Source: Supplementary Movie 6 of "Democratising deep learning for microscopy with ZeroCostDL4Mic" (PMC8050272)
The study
The authors provide notebooks that let biologists train and test deep-learning networks on microscopy images using free cloud computing. One of these networks is CARE, a supervised image-restoration method.

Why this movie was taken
It tests a 3D CARE network on live structured illumination microscopy (SIM) data. The cells are living DCIS.COM cells (a human breast line) stably expressing lifeact-RFP, which labels the actin cytoskeleton. The network was trained on fixed cells of the same line, pairing low-signal lifeact-RFP images with high-signal phalloidin-488 images. Left: the SIM input (Lifeact-RFP). Right: the CARE prediction, computed from that input and not a separate recording. Top: the wider field, with a yellow box; bottom: the boxed region (ROI) magnified. A single z plane is shown; colours appear to code intensity in one channel, from dark purple to pale yellow. Scale bar 20 µm (top row). The printed clock runs from 00:00 to 20:00; its units are not stated, probably min:s, with about 41 distinct frames (so about 30 s apart).

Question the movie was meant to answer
How do the input and the network's prediction compare over time, and what does the actin of these living cells do in each?

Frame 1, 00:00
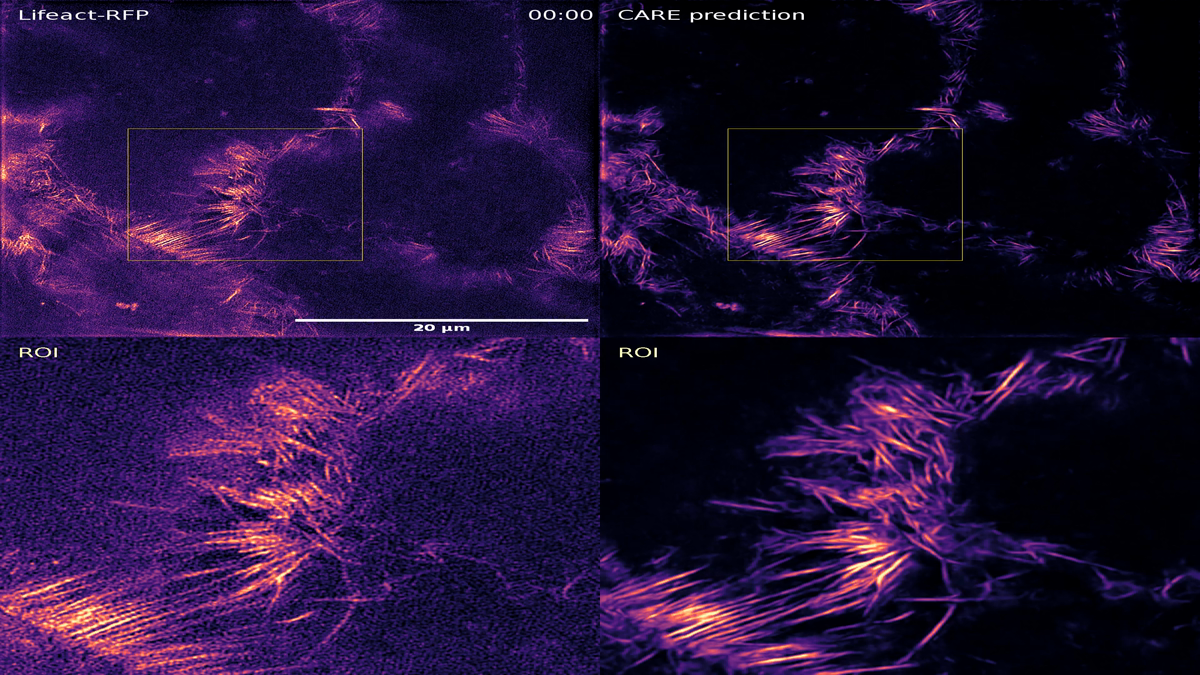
These are living DCIS.COM breast cells, apparently in close contact, and their actin is concentrated at the margins as bundles. Actin filaments grow mainly by adding subunits at their barbed ends, while crosslinkers gather them into bundles and myosin pulls on some of them. Continual turnover lets a cell extend protrusions and remodel its contacts. Lifeact-RFP binds filamentous actin reversibly, so its signal reports where filaments are dense, though it also leaves some diffuse unbound probe.

At the start, bundled actin outlines broad, actin-poor areas, probably cell bodies about 20 µm across in this plane. In the ROI, bundles a few micrometres long splay in fans from a curved margin, and a denser, nearly parallel array lies beside them. They resemble filopodia or microspikes reaching over or against a neighbour, but without a membrane marker I cannot assign each bundle to a cell or exclude lateral membrane folds. Thinner strands continue along the adjoining border.

The main bundles appear in both input and prediction. CARE removes grain and haze, which may include real diffuse or out-of-plane actin, and sharpens faint strands that the input supports only weakly. The time series will test whether such strands persist and move coherently as the actin remodels; one frame cannot show turnover.

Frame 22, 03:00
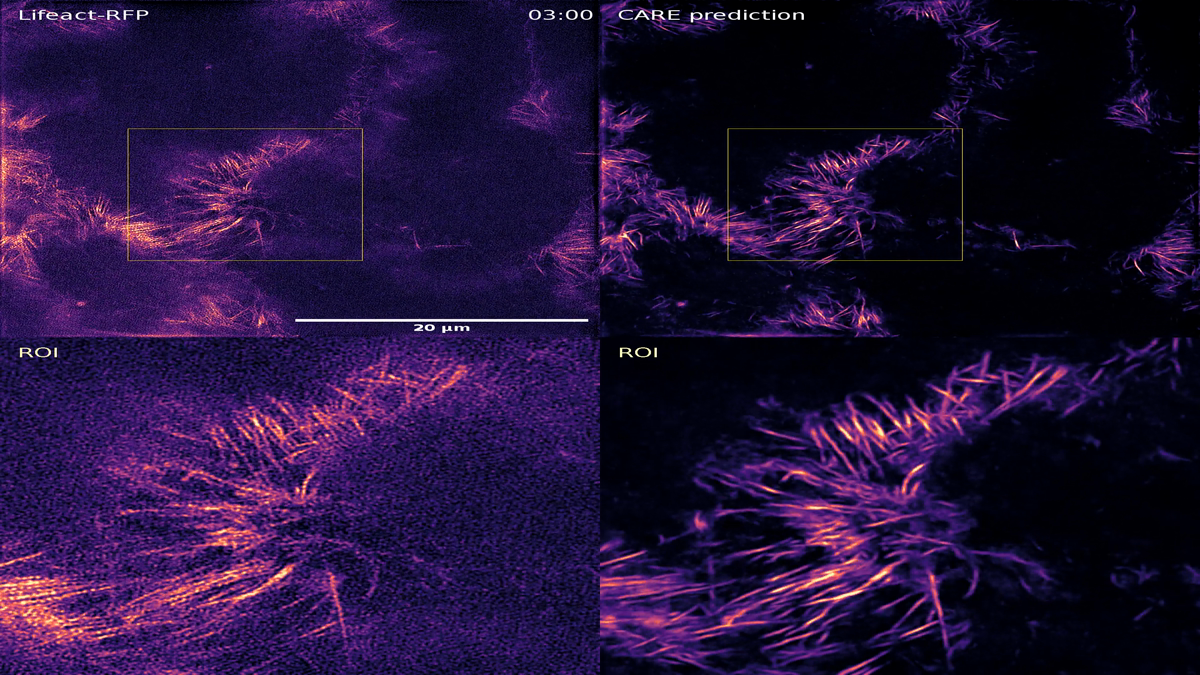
The cells keep their contact zone but rebuild the actin within it over about three clock units, probably minutes. The upper part of the fan, a compact tangle at first, has opened into a row of short, nearly parallel bundles that cross the border steeply, at roughly 70° (the picture is stretched about 1.8-fold sideways, which makes them look more oblique). Longer bundles still converge on roughly the same hub, and between about 01:30 and 03:00 their far tips advance by roughly 1 µm. The rest builds up gradually from about 01:00, and many individual bundles cannot be followed between successive frames. That suggests fast assembly, disassembly and pivoting, probably of filopodia or microspikes pushed by barbed-end polymerisation and pulled by retrograde flow, although one plane cannot separate these from tilting in z.

The neighbouring parallel array becomes slightly sparser where it faces the fan. The thin strand leaving the hub persists until about 01:30, then breaks up and fades, either through disassembly or by leaving the plane; bleaching alone would not remove it while nearby bundles stay bright.

The rearranged fan appears in both input and prediction, so CARE did not invent it. Its finest strands remain less certain.

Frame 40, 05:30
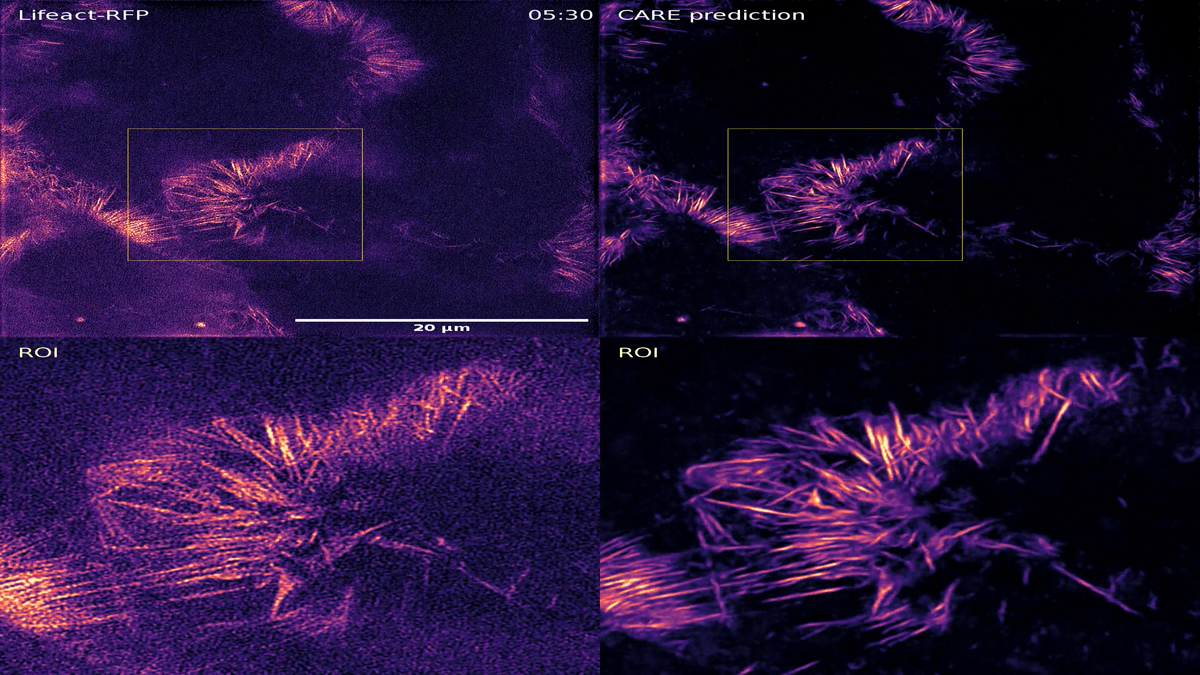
The cells are shifting bundled actin between contact sites while keeping the contacts. In the ROI, the fan gains about another half micrometre by 04:00 and then holds its reach, with its far tips lined up along a rounded rim through 05:30, as if bundles were bracing a bulging membrane edge rather than still pushing it out. The long lower bundles thin out and lie flatter. Elsewhere, the upper contact condenses from scattered bundles into a dense fan, while the lower patch and the small tuft on the right weaken. Each frame's overall brightness looks equalised, so only such relative changes can be read; their opposite directions argue against simple focus drift as the sole cause. Local assembly and disassembly, perhaps under Rho-family GTPase control, is likelier, though membrane tilt could contribute.

From about 04:00, bundles extend from the hub away from the fan, and a thin strand persists there through 05:30. It lines up with fragments leading to the far contact, so it probably follows a cell border. Its persistence in the input supports it, but CARE draws its outer part more continuous than the input shows.

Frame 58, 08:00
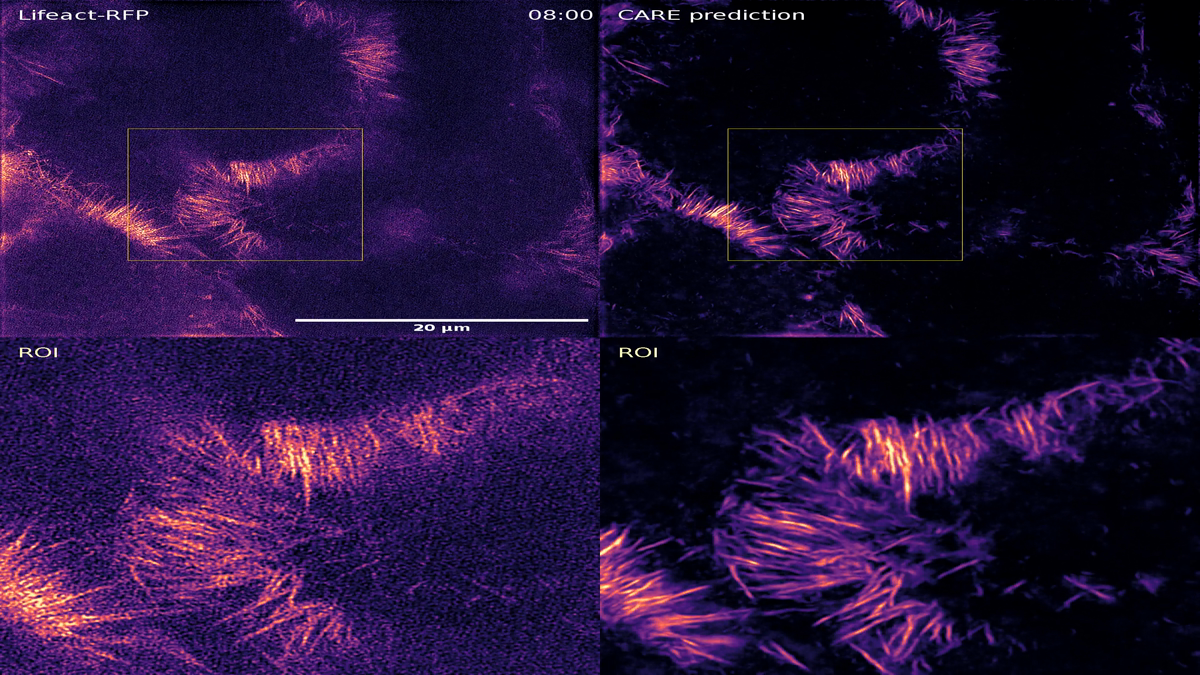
The cells pull the fan back and sort its bundles into tighter, more parallel groups. Its outward spread was therefore transient: the far rim retreats by roughly 1 µm, mostly after 06:30, and by 07:30 the crossing bundles have given way to a closely aligned array. The long lower bundles that reached toward the neighbouring array thin out and are gone by about 07:00, leaving a gap of roughly 1 µm that bundles from the array begin to re-enter by 08:00. Meanwhile, actin along the upper border condenses into a dense palisade, and a separate tuft builds up below the hub. Retraction probably combines slower tip polymerisation with retrograde flow or myosin pulling; crosslinking or compression of the membrane could align the bundles. Tilting out of the plane remains possible.

The strand beyond the hub breaks into fragments, so it was less stable than it seemed at 05:30. Near the line of fragments toward the far contact, a hazy patch brightens in the input from about 06:30, probably actin above or below the plane.

Input and prediction agree on the retreat, palisade and tuft. CARE leaves most of the haze out, and its strand fragments are barely above noise in the input, so their crisp outlines deserve caution.

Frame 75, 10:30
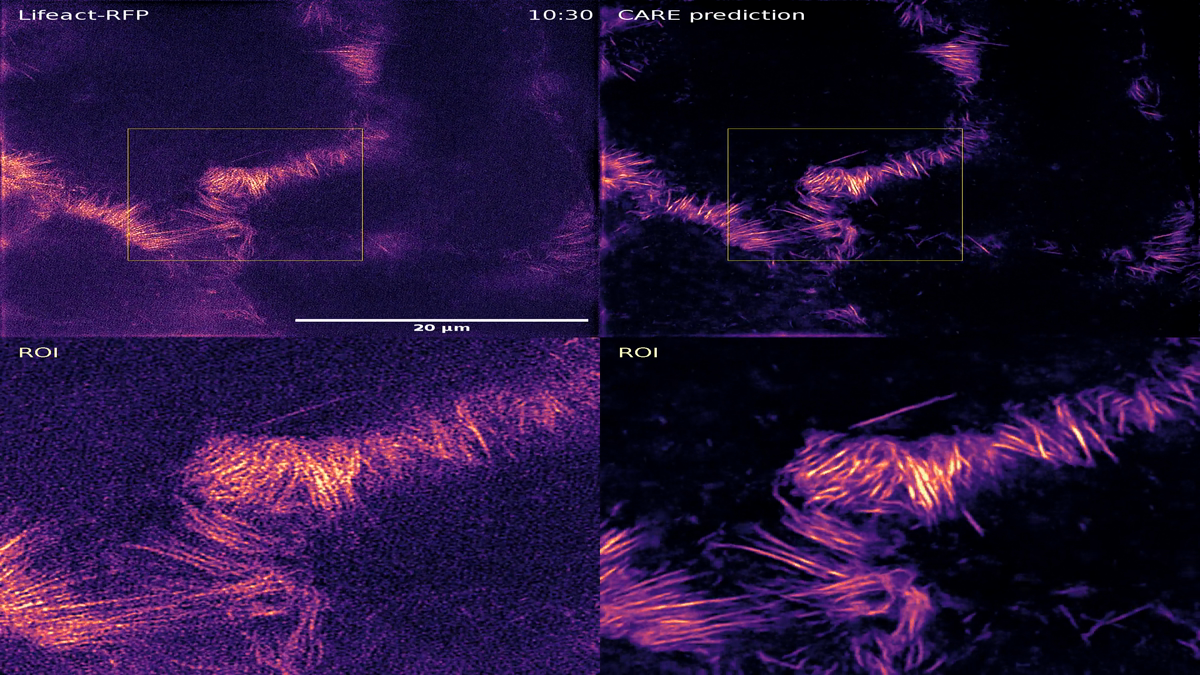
The cells fold the fan into the border and reconnect it to the neighbouring array. The fan still has its rounded rim at 08:30, but from about 09:00 it narrows quickly, and its upper bundles merge with the palisade into a dense cluster with a blunt end. By 10:30 the actin follows an S-shaped course. Below the cluster, bundles of the neighbouring array reach across by about 09:00, and from 09:30 those on the cluster's side lengthen or realign until the two sets overlap, refilling the gap left at 07:00. The whole border also moves nearly 1 µm toward the actin-poor cell on its lower side. The cells probably shift the contact itself here, with polymerisation extending bundles and myosin drawing the margins together; membrane tilting into the plane could mimic part of this.

One straight bundle emerges beside the cluster around 09:30 and lies apart by 10:30, about 3 µm long, perhaps a filopodium whose base has left the plane. The palisade also extends along the upper-right border, while the small tuft at the lower edge fades. The hazy actin patch near the far border is brightest around 09:00–10:30, and CARE draws short strands within it.

The input supports the fold, bridge and, faintly, the lone bundle. Isolated strands beyond the hub remain doubtful in CARE.

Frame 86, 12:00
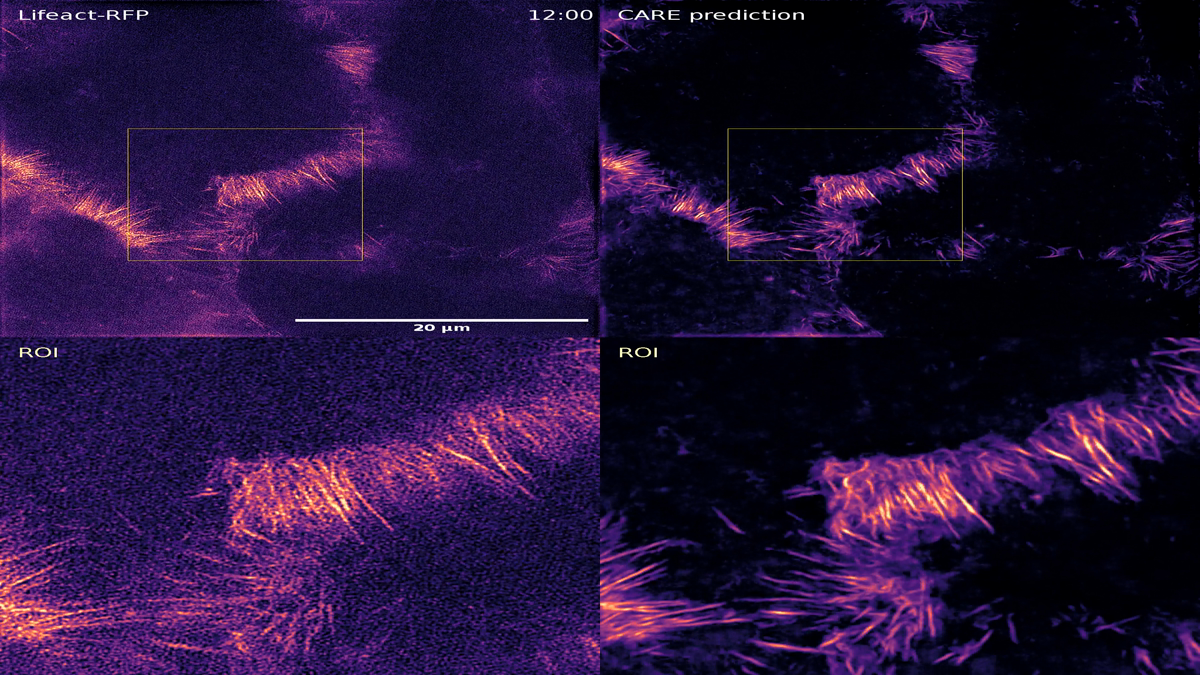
The cells tighten the fold into a compact palisade and slacken the bridge beside it. The cluster's blunt end draws back by roughly 1.5 µm, mostly after 11:00, partly along the border and partly because the whole border keeps advancing toward the cell on its lower side; its crossing bundles become more nearly parallel, lying steeply across the border by 12:00. Myosin pulling or crosslinking could do this, as could the contact shortening or tilting in z. Farther along, bundles lengthen and project into the actin-poor area on the lower side, with some still prominent at 12:00, which suggests continuing tip growth or a local change in membrane angle.

Below the cluster, the curved hook opens at 11:00 and becomes a splayed brush, while the strands linking it to the neighbouring array grow sparser, though a few faint ones still cross at 12:00. The reconnection is weakening rather than broken. The lone bundle shortens slightly by 11:00 and is gone by 11:30, through disassembly, retraction or loss from the plane.

Input and prediction share these changes. CARE's new fragments toward the far contact have only weak input support.

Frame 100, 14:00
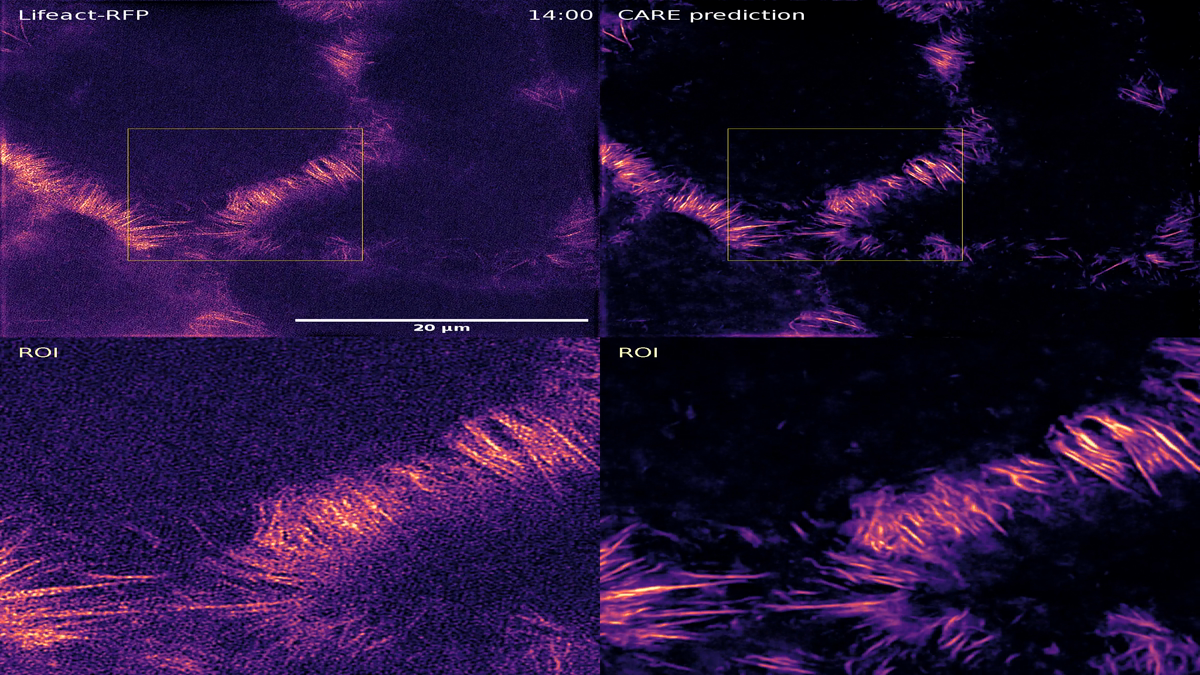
The cells carry actin along the border and bridge the gap again, this time with fewer, straighter bundles. The border advances almost another 1 µm toward the cell on its lower side, and the palisade's blunt end recedes by nearly 2 µm, partly with that advance. Its bright parallel bundles give way by 14:00 to a modestly dimmer, finer mesh. Farther along the same border, bundles strengthen and, by 13:30–14:00, arch around a small actin-poor pocket. Opposite trends on one border suggest local turnover, with myosin pulling possibly helping, though membrane tilt could add to them.

Below the cluster, the brush flattens and thins. Only sparse strands link it to the neighbouring array until 13:00; from about 13:30, long bundles from the array, and others in line with them, span the gap, perhaps filopodia extending or bundles aligned by tension. Contact across this gap therefore looks intermittent.

A tuft sharpens at the ROI's lower edge from about 12:30. It is the patch that was hazy farther along that border, now nearer and in focus, so shift and focus explain it at least as well as new assembly. A second tuft becomes crisp by 13:30 on the border far to the right, where haze was already present. The input supports both tufts and the bridge; CARE sharpens their individual strands.

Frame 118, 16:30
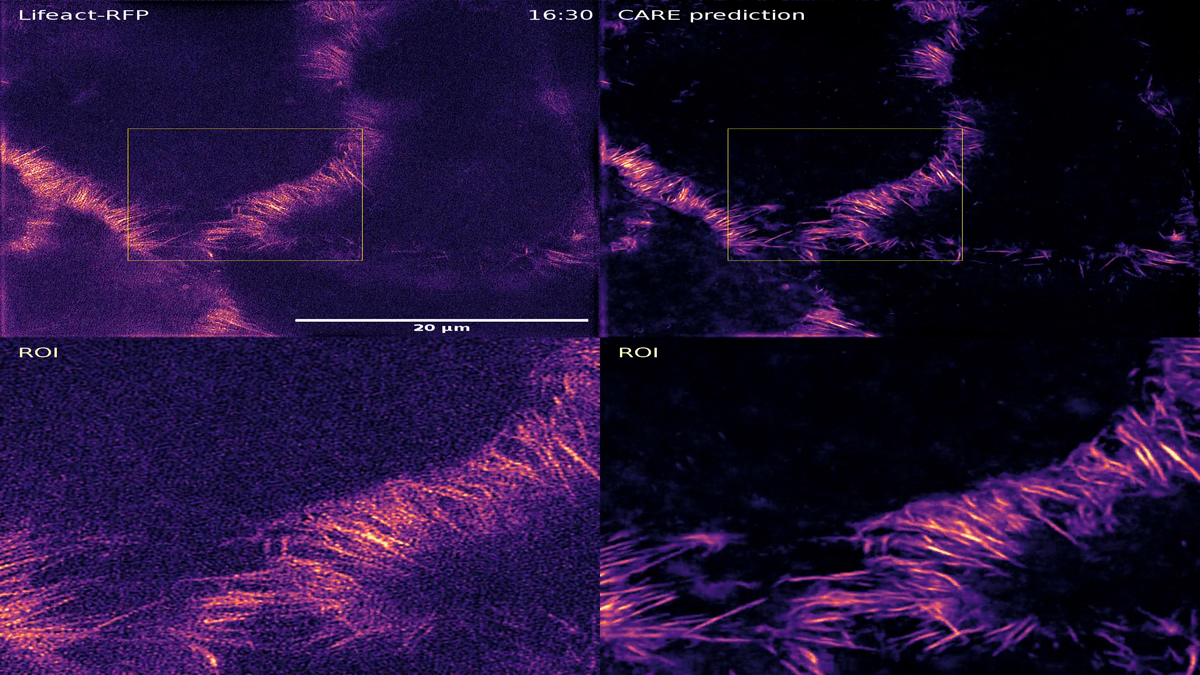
The cells smooth the upper border into one nearly continuous band while the bridge beside it fails again. The border advances about 1 µm more toward the cell on its lower side. The actin-poor pocket narrows from 14:30 and is closed by about 16:00. Its bright bundles separate and their densest part shifts roughly 1 µm along the border. Membrane zippering or myosin pulling could close such a pocket, as could tilting out of the plane. The palisade stays meshy until about 15:30, then regains somewhat brighter bundles, now lying nearly at right angles to the border and without the blunt end. Because each frame's brightness looks equalised, this recovery shows a relative gain in local actin and says nothing about bleaching.

Long bundles still span the gap at 15:30, and thinner ones at 16:00, but by 16:30 mostly one oblique strand remains, while the brush below the palisade thickens with short bundles. Filopodia may be retracting or shortening there. The far-right tuft also shrinks, whereas a patch near the neighbouring array strengthens.

The input supports these changes; CARE's row of fragments toward the far contact now matches a faint line in it, so that border is probably real, though individual strands remain uncertain.

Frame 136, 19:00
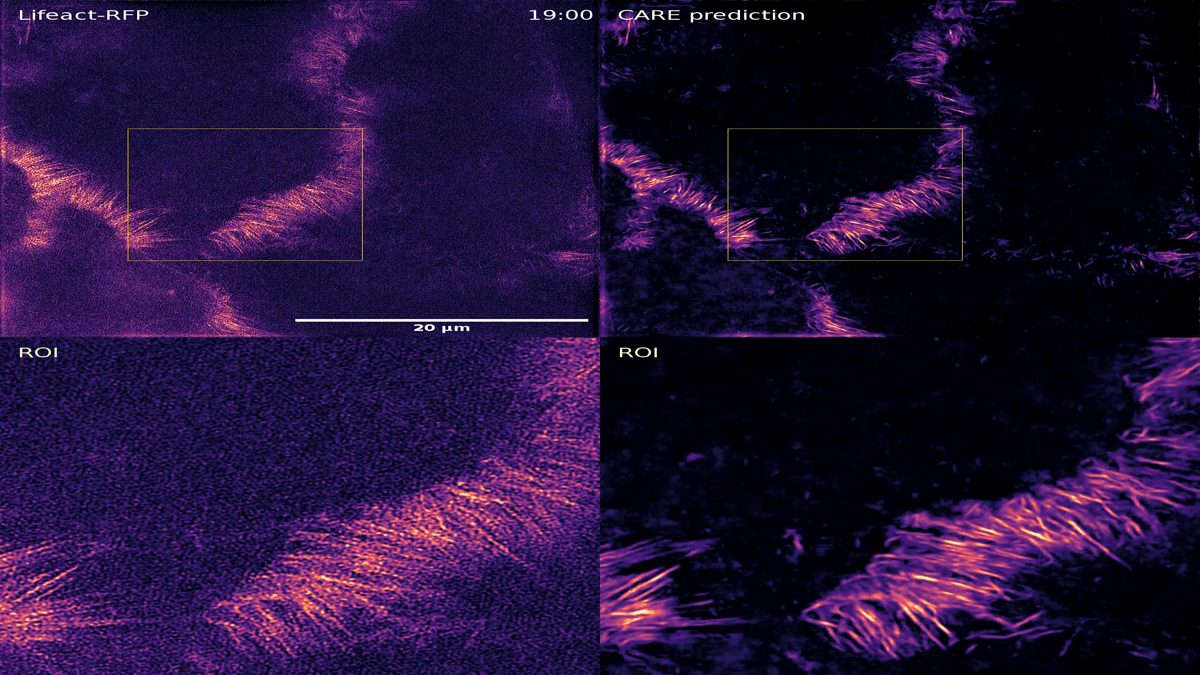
The cells merge the palisade and the brush below it into one broad ribbon, while the gap to the neighbouring array opens again. From 17:00, the space between palisade and brush fills with bundles, and by 18:30 most lie roughly parallel, steeply across the border. The ribbon is about 4 µm wide by 18:00, against about 3 µm for the band at 16:00, and the whole of it moves almost 1 µm toward the cell on its lower side. New polymerisation, crosslinking and closer membrane packing could all contribute, as could the contact tilting so that more of its face lies in plane. A bright bundle pair at 18:30 is unrecognisable by 19:00, so individual bundles keep turning over within a steadier array.

The last oblique strand is already gone by 17:00. The neighbouring array's bundles still point into the gap but no longer cross it, leaving about 2 µm; retraction or loss from the plane could explain this.

The narrow link to the upper contact thins around 18:00 and partly refills by 19:00, when that contact's actin spreads along the border.

The input supports the ribbon and gap; CARE's fragments toward the far contact remain weakly supported.

